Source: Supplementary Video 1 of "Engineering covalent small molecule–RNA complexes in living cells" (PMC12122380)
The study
The authors modify small-molecule ligands so that they bond covalently to their matching RNA aptamers, and test these pairs in vitro and in living cells. One pair is Pepper, a 49-nucleotide RNA aptamer, with MsOc3HBC, a reactive version of the dye HBC that fluoresces when bound to Pepper.

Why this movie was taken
It is part of the live-cell imaging tests of the dye. Human HEK293T cells were transiently transfected with pTornado-Pepper, which makes them express Pepper as a stable circular RNA, and incubated with MsOc3HBC for 5 h. In some cells the RNA signal appears in distinct nuclear bodies, which the authors call speckles or spherical structures. Single greyscale panel: bright signal is Pepper RNA carrying the dye; there is no DNA or other marker. Zeiss LSM 980 Airyscan 2, 40x water objective, 37 °C; cropped and deconvolved. Frames are about 0.5 s apart (caption; the methods give 0.56 s), 99 frames, so roughly 50 to 55 s. Pixel size 50 nm; no clock or scale bar is printed.

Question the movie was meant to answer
How is the Pepper RNA signal distributed in and around a nuclear body, and does this change over time?

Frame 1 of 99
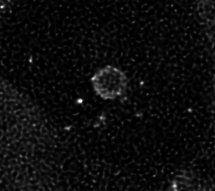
HEK293T cells here transcribe Pepper from the Tornado plasmid. In that system, from other work, flanking ribozymes cut the transcript and the cell's ligase RtcB joins its ends, so the circle escapes exonucleases and accumulates. HBC-type dyes fluoresce when Pepper's folded pocket holds them rigid, and MsOc3HBC also bonds covalently to the RNA. The signal therefore reports tagged Pepper, and movement of a spot should reflect movement of RNA or its carrier, with little contribution from dye exchange.

After 5 h of labelling, Pepper is concentrated in the shell of a roughly spherical nuclear body. The rim is patchy, with denser clusters on one flank and along the edge, while the core carries only weak signal. The RNA probably coats the body or occupies an outer layer, with a core that excludes it or is made of other material; a nucleolus-associated rim is another possibility, and no marker identifies the body. Separate compact foci lie around it, one brighter than any part of the rim, and a faint one sits just off the edge. These may be small RNA–protein assemblies. The fine mesh across the field is largely deconvolved noise, so faint detail inside the core is unreliable.

The series asks whether rim clusters rearrange, and whether the foci move, join or leave the body, within about 50 s.

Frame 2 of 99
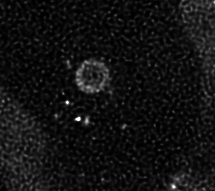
The Pepper-rich body has not really jumped. Between these two images it sits about half its diameter away, but the foci are also rearranged, the borders of the surrounding diffuse signal are displaced, and that signal is brighter, while the compact deposit outside stays put. No nuclear process would plausibly do all this in half a second and leave the deposit behind. The opening image appears to be out of order (it matches the end of the recording), so the movement, the apparent loss of its bright edge cluster and the reshuffled foci say nothing about RNA dynamics. This second image is the better starting state.

Here the body keeps the same organisation: a Pepper-rich shell around a dim core, about 1.6 µm across at the stated pixel size. A single bright focus lies near it, and further out two foci sit side by side about a quarter of a body diameter apart, one brighter. A faint elongated focus stands just off one flank. Diffuse signal is about three times stronger beyond the borders of the darker area holding the body. That area is probably the nucleus and the diffuse signal cytoplasmic circular RNA, although no marker shows it. No fusion with the body can be judged from a pair of images that are not consecutive.

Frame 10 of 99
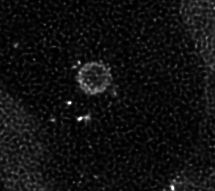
The nuclear body is nearly stationary: over about 4 s it shifts by less than a twentieth of its diameter, and it keeps its size, Pepper-rich shell and dim core. A body this steady is probably confined by surrounding chromatin or a scaffold. Dense rim patches reshuffle between neighbouring time points, too close to noise to show RNA flow within the shell.

The foci differ in how freely they move. Two bright ones barely move, suggesting they are anchored or in a tight pocket. A fainter partner jostles beside one of them, coming close and separating again without merging, so they are probably loosely confined together. Another faint focus wandered and then disappeared, probably out of focus. Small foci hover at the body's edge, sometimes appearing to touch it and sometimes standing just clear, but no lasting fusion or release is visible.

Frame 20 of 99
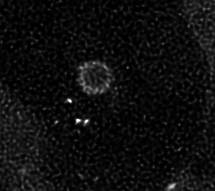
The nuclear body stays in place over these 5 s, keeping its size, Pepper-rich shell and dim core, which strengthens the case for confinement and shows no net redistribution of RNA between rim and core.

The two small foci at its edge are no longer separate. Over the following seconds a brighter, slightly protruding patch shows on that same flank of the shell, then is gone by now. They may have touched or briefly docked on the body, but slipping out of focus or rim flicker would look similar, so lasting uptake is not shown.

The paired foci nearly bridge midway, then separate again as two distinct spots, so they look tethered or caged together and do not coalesce. The partner, fainter before, now almost matches its neighbour; because the dye is covalently attached, this probably reflects movement in depth more than RNA gain. The nearby single focus only jitters, and a faint one beside the pair dims and returns near the same place, probably also locally confined.

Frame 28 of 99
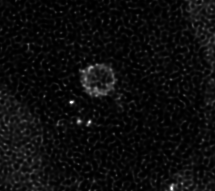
The Pepper body and the foci near it behave as if held in one slowly moving matrix: over about 4 s they shift together by roughly an eighth of the body's diameter, the first clear displacement of the body, with their arrangement nearly unchanged. The facing border of the surrounding diffuse signal moves the same way, whereas the bright deposit outside stays put, so slow movement of the whole nucleus is more likely than simple stage drift. The shell stays RNA-rich and the core dim, so there is still no net exchange between them.

One flank of the shell carries a small bright knob that recurs at nearly the same place, sometimes protruding, and is faint by now. This is probably a local RNA cluster embedded in or docked on the surface; neither arrival nor release is visible. Weak, irregular signal also persists just off the opposite lower flank, perhaps loosely associated RNA.

The paired foci stay separate. One blurs and then sharpens while its neighbour dims, which supports independent movement in depth within local confinement over RNA transfer.

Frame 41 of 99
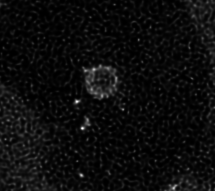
The paired foci stay close but swing around each other, so the link or shared pocket holding them must be flexible. Over about 7 s they go from side by side, through a smear joining them, to a diagonal, nearly stacked arrangement, with one compact bright focus and one dimmer, drawn-out one. Two signals are still resolved, so lasting fusion is not shown, although the smear makes it uncertain which is which. Independent Brownian movement of two RNA assemblies in a small chromatin space would probably look the same.

The nuclear body drifts by about a tenth of its diameter, and the single focus moves broadly with it, in line with a slowly shifting nuclear matrix. The knob recurs on the same flank and now protrudes, supporting an RNA cluster anchored to the shell and arguing against much in-plane rotation of the body. The shell and dim core show no lasting exchange.

Another focus appears midway through the interval, well away from the body, and persists with small jitter. It probably moved into focus, since new RNA assembly this fast is less likely.

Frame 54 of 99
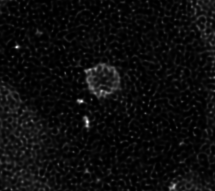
The paired Pepper foci make close, reversible contact without lasting fusion. They collapse into one bright spot about 2 s in, are barely resolved again within the next second, pull further apart into a stacked pair, then end as a short rod. Small liquid droplets that truly touched would probably round up into one, so these may be gel-like RNA–protein assemblies, or separated by a tether or chromatin; overlap in depth could also mimic contact.

Confinement differs across the nucleus. The single focus near the body only jitters, whereas a focus far from the body comes into view, vanishes and reappears about half a body diameter away within some 3 s. If it is the same assembly, it moves in a more open space.

The knob is not simply part of the shell. It stays on the same flank, brightening and fading, but about 5 s in it stands just clear of the rim as a separate spot, then is back at the edge half a second later and clear again once more. That weakens the idea of a cluster anchored to the surface and fits an assembly hovering beside it. Weak signal off the opposite lower flank remains in the average of these seconds, though it is hard to see in any one image. The RNA-rich shell and dim core persist, with no net exchange.

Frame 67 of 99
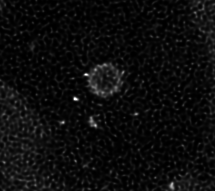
The Pepper cluster I called a knob now separates more clearly from the nuclear body and comes back. It starts as a protruding corner, stands clear of the edge from about 2.5 to 4 s in, with its centre up to a quarter of a body diameter outside the rim, touches again within about a second, and ends as a bright spot just at the rim, slightly further down the same flank. A separate RNA assembly probably hovers there on a flexible tether or in a chromatin pocket beside the surface; weak, reversible binding is also possible. It does not merge into the shell, which remains RNA-rich around a dim core.

The paired foci resolve into two clear spots about 2.5 s in, compact again into nearly one, and then stretch into a two-part shape, so close contact still does not lead to lasting fusion.

The distant focus blurs and fades, probably leaving focus. Two others appear: one near the pair returns at almost the same offset from the body as the faint focus seen there earlier, so it was probably held in place and only left focus. One beyond the opposite flank shifts by roughly a quarter of the body's diameter within 2 s, suggesting looser confinement.

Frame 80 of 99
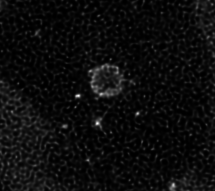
A second Pepper focus now hovers at the nuclear body's surface, on the flank opposite the first. It starts as a small tag on the rim, stands clear by about 5 s, with a gap of roughly a quarter of the body's diameter, and is faint by now. This could be release of RNA from the shell, but a separate assembly drifting into focus beside it would look the same. The first focus dims and lengthens into a spike that still meets the rim and is now a small corner, so its contact persists without visible loss from the shell. The body barely shifts, and its core stays dim.

The paired foci are resolved about 2 s in, then fade together and return as one compact spot with a dim tail. Nearby foci stay bright meanwhile, so the pair probably moved in depth as a linked unit; fusion remains unproven.

The focus beyond the opposite flank now keeps to a small area for 7 s, so my earlier reading of looser confinement looks too strong.

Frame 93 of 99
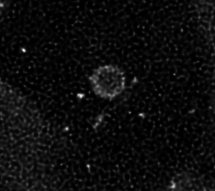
The nuclear body's Pepper-rich surroundings look more like a population of locally held assemblies than RNA being shed. The second focus beside the shell is lost for about 2 s, then reappears in nearly the same place and ends as a compact spot clear of the rim. A released RNA would probably have diffused away, so this favours a separate assembly hovering in a tether or pocket and moving in and out of focus. The first focus remains a small corner on its flank, slightly further along the rim.

The paired foci pass from a wedge to two stacked spots and end as a dim, drawn-out streak while their bright neighbour holds steady. Their separation argues against stable fusion.

Confinement still varies by site: a distant focus stays local while faint, brightens about 4 s in, then jumps by roughly 0.4 of a body diameter in the last second, probably through more open space. The body hardly moves; its shell looks more diffuse, but no lasting transfer into the core is evident.

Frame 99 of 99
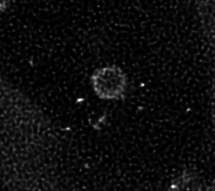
The Pepper-rich body ends the movie holding its RNA steadily, while the assemblies around it keep moving. The second focus steps away from the shell in the first second, widening its gap to over a third of the body's diameter, then sharpens and stays there. Separation followed by renewed confinement fits a pocket or slack tether beside the body better than free release.

The paired foci fade, reappear as a forked shape, separate into two spots, then end as a dim, irregular streak. Two assemblies therefore still seem to be present, probably moving in depth. The distant focus shifts by about 0.4 of a body diameter over some 2 s, then stays local and fades.

Across roughly 50 s, the shell stays RNA-rich, the core dim, and no lasting fusion or uptake is established. A constant pattern excludes large net redistribution but not balanced exchange of individual RNAs; photobleaching recovery would test that.

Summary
HEK293T cells make circular Pepper RNA, and covalently bound MsOc3HBC reports where it collects: a patchy shell around a dim core, about 1.6 µm across at the stated pixel size, plus compact foci nearby. Frame 1 is out of order. It matches frame 99 as closely as neighbouring frames match each other, including faint foci missing at frames 20 and 41, so the apparent half-diameter jump at frame 2 is not movement, and the sequence is best read from frame 2.

The body is nearly still for the first 10 s. From about 10 s (frame 20) to the end (about 50–55 s), it drifts by roughly half its diameter. Nearby foci broadly follow, and over the movie both borders of the surrounding diffuse signal shift the same way by about the same total, while a deposit outside hardly moves. The nucleus as a whole probably moved, with the body held in place inside it. The paired foci meet and separate repeatedly, most clearly at about 20–36 s. One focus stands clear of the shell and returns to it, briefly at about 25–29 s and most clearly at about 29–36 s; another hovers beside it from about 35–40 s. The shell itself persists, suggesting a stable scaffold within locally confining nucleoplasm. It dims by about an eighth, mostly in the first 15–20 s while the diffuse signal also falls, which is probably bleaching.

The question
The movie answers this partly. Pepper signal is richest in the body's shell, about a quarter as strong in its core, and concentrated again in separate foci around it; frames 20, 41, 80 and 99 show this. That overall distribution does not change lastingly, and the core-to-shell ratio stays nearly constant, whereas the foci change position and contact: frames 41–67 for the pair and the first surface focus, frames 67–99 for the second. Rim patches show no trackable rearrangement above noise. No stable fusion, uptake or proven release is seen. Focus loss, deconvolution noise and a single optical plane limit small changes, and a steady pattern cannot exclude balanced RNA exchange. Without a marker, the body's identity and nuclear position rest on the authors' description, although the darker area bounded by brighter diffuse signal fits a nucleus.

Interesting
1. The body looks hollow for RNA. Pepper may coat a core that excludes it, or the dye may fail to reach or fluoresce there. The dim core is fairly certain, its cause is not. RNA FISH against Pepper, with nucleolar, speckle and paraspeckle markers in three dimensions, would separate these.

2. The paired foci touch without lasting fusion. They may be gel-like RNA–protein assemblies, or be linked or separated by chromatin; overlap in depth could mimic contact. I am moderately sure that two persist. Fast volumetric tracking with labelled chromatin, plus photobleaching recovery of single foci, would test this.

3. Small foci linger beside the shell, and one leaves and rejoins it. This could be weak docking, a flexible tether or a chromatin pocket; exchange with the shell is possible but unproven. Confidence is low to moderate. Photoactivating shell RNA, using a compatible tag, and tracking it into foci would test exchange; comparing focus residence at the shell with random nuclear sites would test docking.

